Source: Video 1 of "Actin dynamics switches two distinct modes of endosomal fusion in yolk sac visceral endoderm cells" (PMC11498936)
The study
The authors image the unusually large endocytic vesicles of visceral endoderm cells in living, whole embryonic day 8.5 mouse embryos, to study how vesicle membranes behave during endocytic trafficking. They combine this with mathematical modelling and test what actin does.

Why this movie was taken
It is part of the basic description of late endosomes in untreated cells. The embryo was pulse-labelled for 5 min with Alexa Fluor 488-transferrin (green), an endocytosed cargo that marks the inside of the vesicles; membranes and actin are not labelled. Filming was about 5 min after labelling, by confocal microscopy at room temperature, in a plane about 1-6 µm below the apical surface, where the paper says the medium-sized round vesicles are late endosomes. Single panel, no printed clock. The methods give 40 images per time-lapse, 5 or 10 s apart; which interval applies here is not stated. Frames are repeated in the file (120 frames, about 44 distinct). Scale bar 10 µm.

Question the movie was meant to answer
How do labelled late endosomes behave over the minutes after uptake, including in position, shape, size and relation to neighbouring vesicles?

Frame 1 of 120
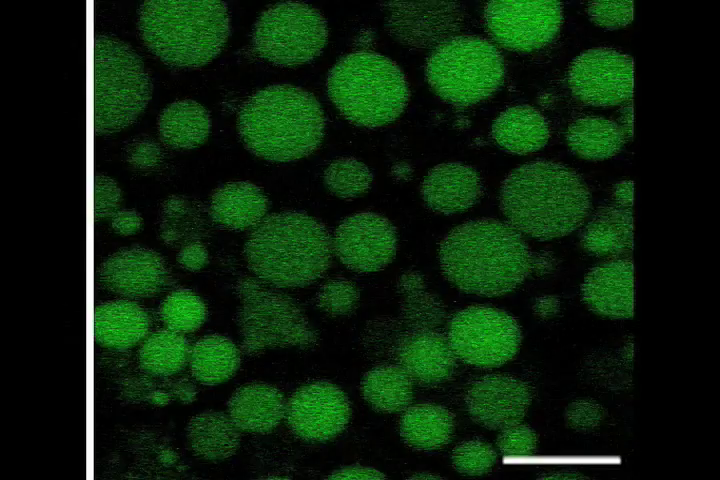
Visceral endoderm cells feed the early mouse embryo by taking up maternal proteins at their apical surface and passing them through endosomes toward large lysosomal vacuoles. In other work, cubilin is required for transferrin uptake by these cells, whereas its partner megalin is dispensable for embryonic growth [PMC6629654]. Because late endosomes here are micrometres wide, their shape and contacts can be followed directly. The movie asks whether they move, deform or merge as cargo moves inward; merging would pool cargo, but would also leave excess membrane, since two spheres have more surface than one sphere of the same total volume.

Minutes after the pulse, transferrin already fills many endosomes, mostly about 3-8 µm across. It is spread through each lumen rather than confined to a rim, so much of it is probably free in the fluid. Most endosomes are round, as expected if internal pressure keeps the membrane taut. Several neighbours touch, including the cluster at lower left, but each keeps its own outline, so there is no sign yet that their contents have joined. Signal differs between endosomes, probably reflecting different cargo loads or dilution, though depth in the optical slice also contributes. One dim, angular compartment below a large round endosome stands out: it may be slack after a recent fusion, squeezed by unlabelled neighbours, or cut near its edge.

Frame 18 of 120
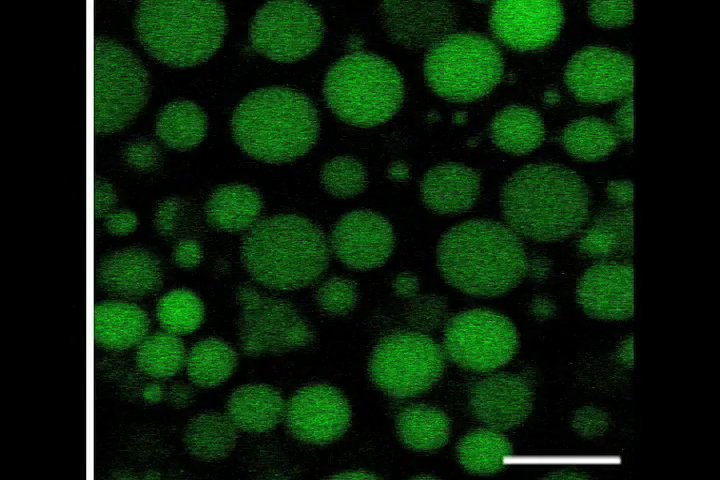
Late endosomes are fusing with each other. Between two successive images, two touching pairs low in the field, one in the middle and one near the scale bar, each lose the boundary between them. Each pair becomes one elongated body with continuous transferrin, so their lumens have joined. The neck opens within one imaging interval (5 or 10 s). The larger product is egg-shaped one image later and nearly round by now, so rounding slows as it nears completion.

Tethers and SNAREs probably opened the pores, and membrane tension or a squeeze from surrounding actin may have driven the rounding. The larger product is about 6 µm wide, roughly 7% more than adding its partners' volumes predicts, but one partner was blurred and probably not cut through its widest point. Two equal spheres would leave about 20% spare membrane if volume is conserved, and about half that if the extra width is real; its fate is invisible without a membrane label.

Contact alone is not enough: the lower-left cluster and the large touching pairs remain separate. The angular compartment has stayed angular while fusion products rounded, which weakens my recent-fusion explanation and favours squeezing or an edge cut.

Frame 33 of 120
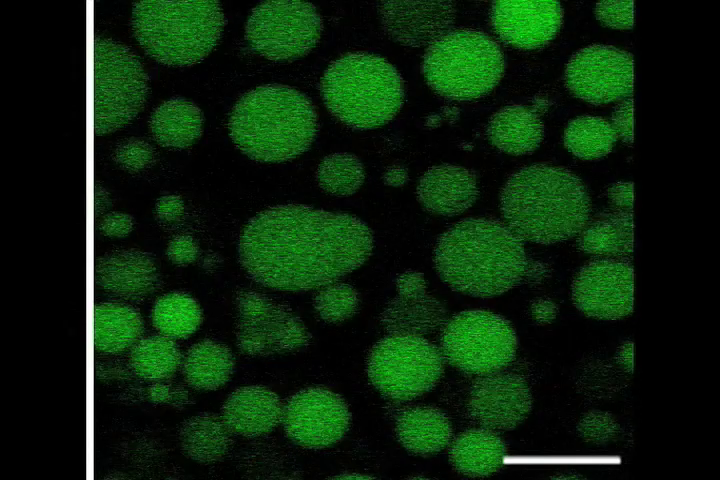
Late endosomes are fusing serially: one large endosome absorbs two neighbours in quick succession. Its smaller upper neighbour merges first, giving an egg-shaped body that is nearly round one image later. In the next image, only two intervals after the first fusion (10 or 20 s), it has joined its right-hand neighbour. This second fusion was caught earlier, as a dumbbell with a wide neck; one image later the waist has almost filled and the body is pear-shaped.

Transferrin looks even across each product, so contents mix quickly, although the partners differed only modestly in brightness. The smaller lobe's far end pulls in more than the larger's, as expected if higher pressure in the more curved lobe pushes fluid across, perhaps helped by actin squeezing.

The first product is somewhat wider than simple volume addition predicts, but one optical plane cannot settle volume. A faint, tiny pair to the left of it probably fuses too, shortening from a rod to one round body, though a depth shift could mimic this. The lower-left cluster still has not fused, so contact alone remains insufficient. The angular compartment keeps its outline, but its corners now shine brighter than its centre, a first hint that it is not one uniform lumen.

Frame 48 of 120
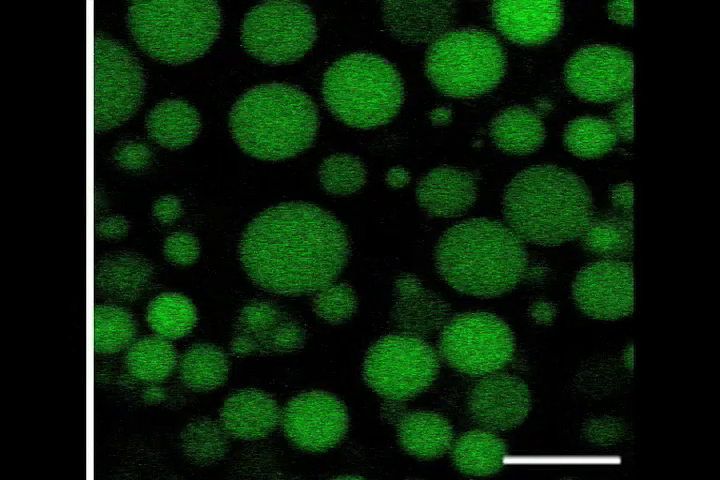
The endosome that absorbed two neighbours has finished rounding. Its far lobe draws in quickly over the first image, then more slowly, and the body is nearly round after about two. This slowing is expected as curvature evens out and the pressure driving fluid from the small lobe falls; actin could still be adding to it. The outline ends smooth, with no slack folds, so surplus membrane was probably removed or packed into structures too thin for a lumenal label to show. A small endosome below touches the product throughout without merging, as does the lower-left cluster, so fusion still needs more than contact.

Smaller endosomes probably fuse too: in the upper right, two tiny neighbours give way to one round body between them, though drift in depth could mimic this.

The angular compartment now resolves into three small bodies around a dim centre. I was probably wrong to treat it as one squeezed compartment; it looks more like clustered endosomes, although fragmentation remains possible.

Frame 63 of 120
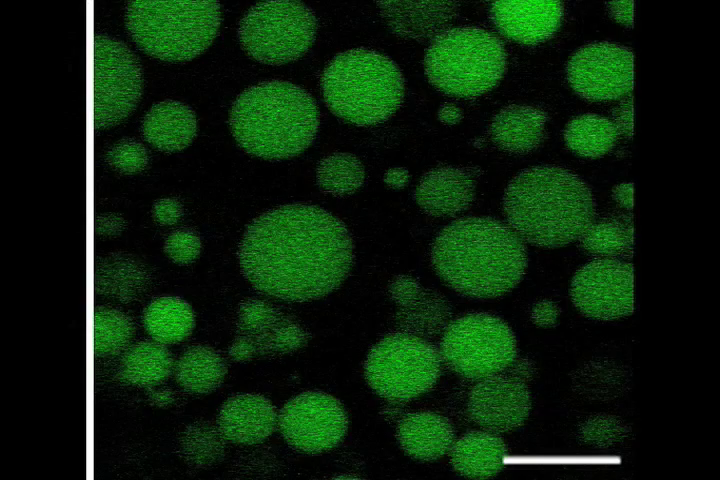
The large endosome has fused a third time, absorbing the small one that had been touching its lower side. One image after the last view, the small endosome's outline is gone and the large one bulges, by about 0.7 µm, exactly where it sat. The bulge is almost gone in the next image and no longer detectable in the one after, so the lumens join within one interval and the shape relaxes in little more than one further interval. I had used this pair as an example of contact without fusion; contact was a waiting stage of about five intervals (25 or 50 s), probably limited by docking or pore opening.

The higher pressure expected in the smaller, more curved endosome would empty it into the larger, possibly with actin pushing. Adding its volume should widen the product by only about 2%, yet would leave roughly 10% spare membrane. The outline nevertheless ends smooth, so that membrane is again removed or hidden.

The three-body cluster persists without breaking up further, arguing against active fragmentation, and the lower-left endosomes remain separate.

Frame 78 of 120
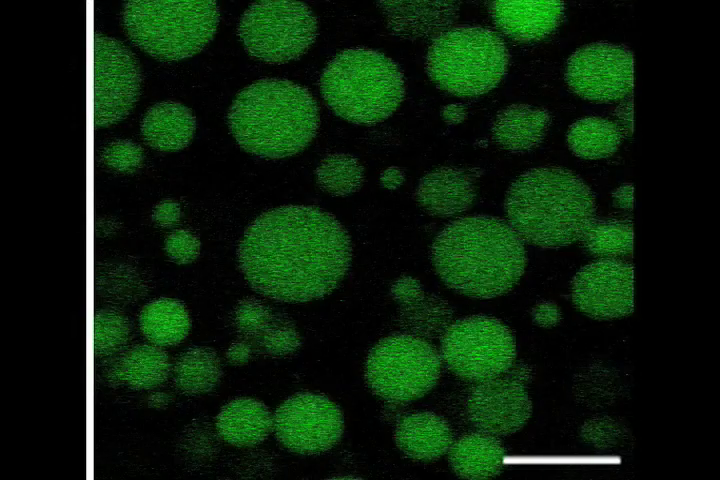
The late endosomes are mostly between fusions: across about five intervals (25 or 50 s), none of the clearly visible large pairs merges. Given the handful of earlier fusions, a gap this short could be chance and need not mean that fusion is slowing. One possible exception lies at the right border, beside the large touching pair: a small endosome and its fainter neighbour change from a notched outline to one smooth, elongated body. That fits a fusion, but the edge cuts it off and a depth shift could mimic it.

The thrice-fused endosome keeps its size and smooth outline, without visible budding or splitting, so its merged state is stable over this time. Any later membrane retrieval must involve little lumenal volume or structures too small to see here. The lower-left neighbours and the adjacent bottom pair stay separate, again suggesting that docking or pore opening sets the wait. The three-body cluster persists; slight dimming of several faint endosomes probably reflects depth drift rather than cargo loss.

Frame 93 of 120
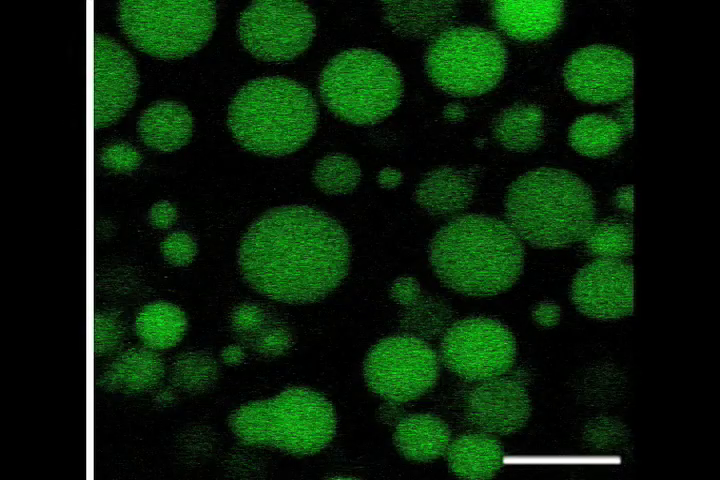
Late-endosome fusion resumes after the lull: the bottom pair, which I had listed as staying separate, merges. The two endosomes meet only at a narrow contact until one image joins them as a dumbbell, its neck already nearly as wide as the smaller endosome. Contact was again a waiting stage, and pore opening and neck widening together took less than one interval.

The product shortens quickly over the next image, to a pear shape, then barely changes over the following one. The smaller lobe's far end draws in most, as expected if its more curved membrane pushes fluid into the larger lobe. Yet this body is still clearly pear-shaped after two intervals, when earlier products were nearly round. Rounding speed therefore varies, perhaps with membrane tension, slow removal of excess membrane, or local actin support; none is labelled.

The other large touching pairs remain separate, and the three-body cluster persists. Fading of the lower-left endosomes probably reflects depth drift.

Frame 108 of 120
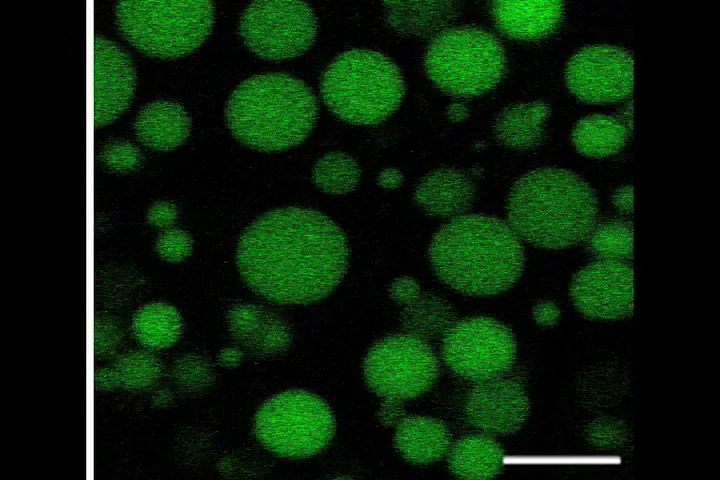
The slowly rounding endosome has now relaxed into a smooth, round body, so its pear shape was a delay and not a permanent arrest. It shortens from pear to egg over about two images, is nearly round by the third, and changes little after that. Counting from pore opening, becoming nearly round took roughly five intervals (25 or 50 s), against one to three for earlier products. The former small lobe's end travels about 2 µm inward while the opposite side hardly moves, so the smaller endosome is still emptying into the larger.

The round product is about as wide as expected if the pear kept its volume, so excess membrane was probably removed or hidden without much fluid loss. Slow membrane handling could explain the delay, but so could uneven actin support.

No other clear fusion occurs. The dim centre of the three-body cluster looks fuller between its two larger members, which depth drift or neighbour movement could explain. A small body protrudes more from a faint upper-right endosome. In most images it is brighter than that endosome, so they probably do not share a lumen; a docked or overlapping separate endosome fits better than a bud or a completed fusion.

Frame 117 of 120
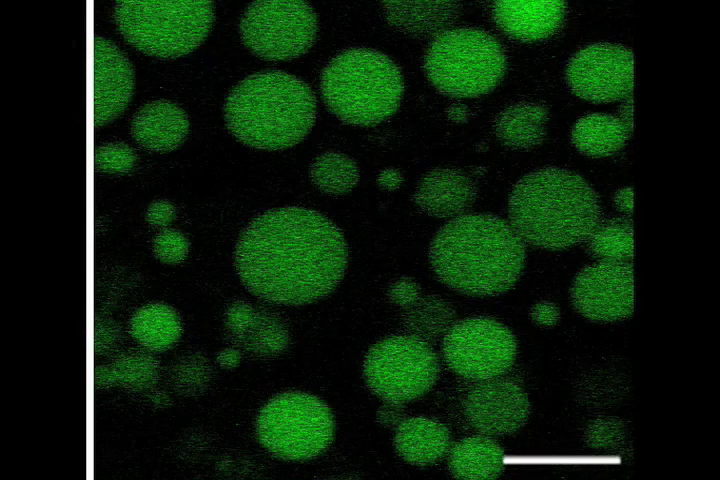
The late endosomes are in another quiet stretch: no clear fusion occurs over three intervals (15 or 30 s). The last fusion product stays round and evenly filled, and the thrice-fused endosome keeps its size without visible splitting. Fusion therefore behaves as effectively one-way on this timescale, building larger, stable compartments that pool transferrin.

The small body protruding from the faint upper-right endosome recedes over the last two images and loses its extra brightness, leaving a nearly smooth outline. That gives no support to a bud pinching off. It could be a small endosome merging, but a shift in depth is likelier, since the body faded and returned in much the same way a few images earlier.

Unfused endosomes mostly hold position, although one small endosome at the left edge drifts about half a micrometre outward. The small left-hand pair and several large touching pairs remain separate, so contact still precedes fusion by variable waits. Where the surplus membrane goes, and whether actin helps remove it, remains invisible with a lumenal label.

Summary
Visceral endoderm cells take up maternal proteins apically and pool them in large late endosomes. Filming covered 40 images, about 3.3 or 6.5 min (5 or 10 s interval). I counted six clear fusions. By frame 18 (30 or 60 s), two touching pairs merged. By frame 33 (55 or 110 s), one large endosome had absorbed two neighbours, then took a third soon after frame 48 (80 or 160 s). By frame 93 (155 or 310 s), the bottom pair joined, becoming round by frame 108 (180 or 360 s). Three fainter mergers, at left, upper right and the right border, are probable only.

Each neck opened within one interval. Smaller lobes emptied into larger ones, as expected if higher pressure in more curved membrane drives flow, possibly with actin helping. Transferrin was evenly spread in the products, which kept their size without visible splitting. Many touching neighbours never fused, so docking or pore opening probably sets the wait. Some lower-left endosomes dimmed and blurred late, probably through depth drift, although fusion with a deeper compartment is not excluded.

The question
Labelled late endosomes mostly hold shape and drift slowly, by up to about 3 µm over the movie; the main change is fusion between touching neighbours. Two bodies become one elongated body, then a larger round one, usually within one to three intervals but once about five. Frames 1, 33 and 63 show serial fusion and rounding; frames 63, 93 and 117 show the slower event. I saw no clear splitting.

The movie answers clearly for fusion, shape and size of the product in this plane. It answers only partly for small endosomes, where depth shifts mimic merging, and for exact timing. It does not show membrane fate or actin's role.

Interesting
1. The thrice-fused endosome ends about 9 µm wide, roughly 7% wider than its four contributors' summed volumes predict. Between a quarter (from its measured width) and a third (if volume is conserved) of their membrane should be surplus, yet its outline is smooth. Membrane may fold inward, enter tubules or be absorbed. I am fairly confident of the surplus, unsure of its exact size and fate. A membrane dye with fast volumetric imaging would test this.

2. Becoming nearly round took one to three intervals in earlier fusions and about five in the last. Tension, membrane removal or local actin may differ. The delay is clear, but it is one case. Imaging actin and membrane together, with actin inhibitors, across many fusions would separate these.

3. One endosome fused three times while other large touching pairs waited. It may carry more active Rab7, HOPS or SNAREs, or simply have had more neighbours. I have low confidence, since chance could explain it. Tagged Rab7 and HOPS, with fusion rates counted per contact, would test it.

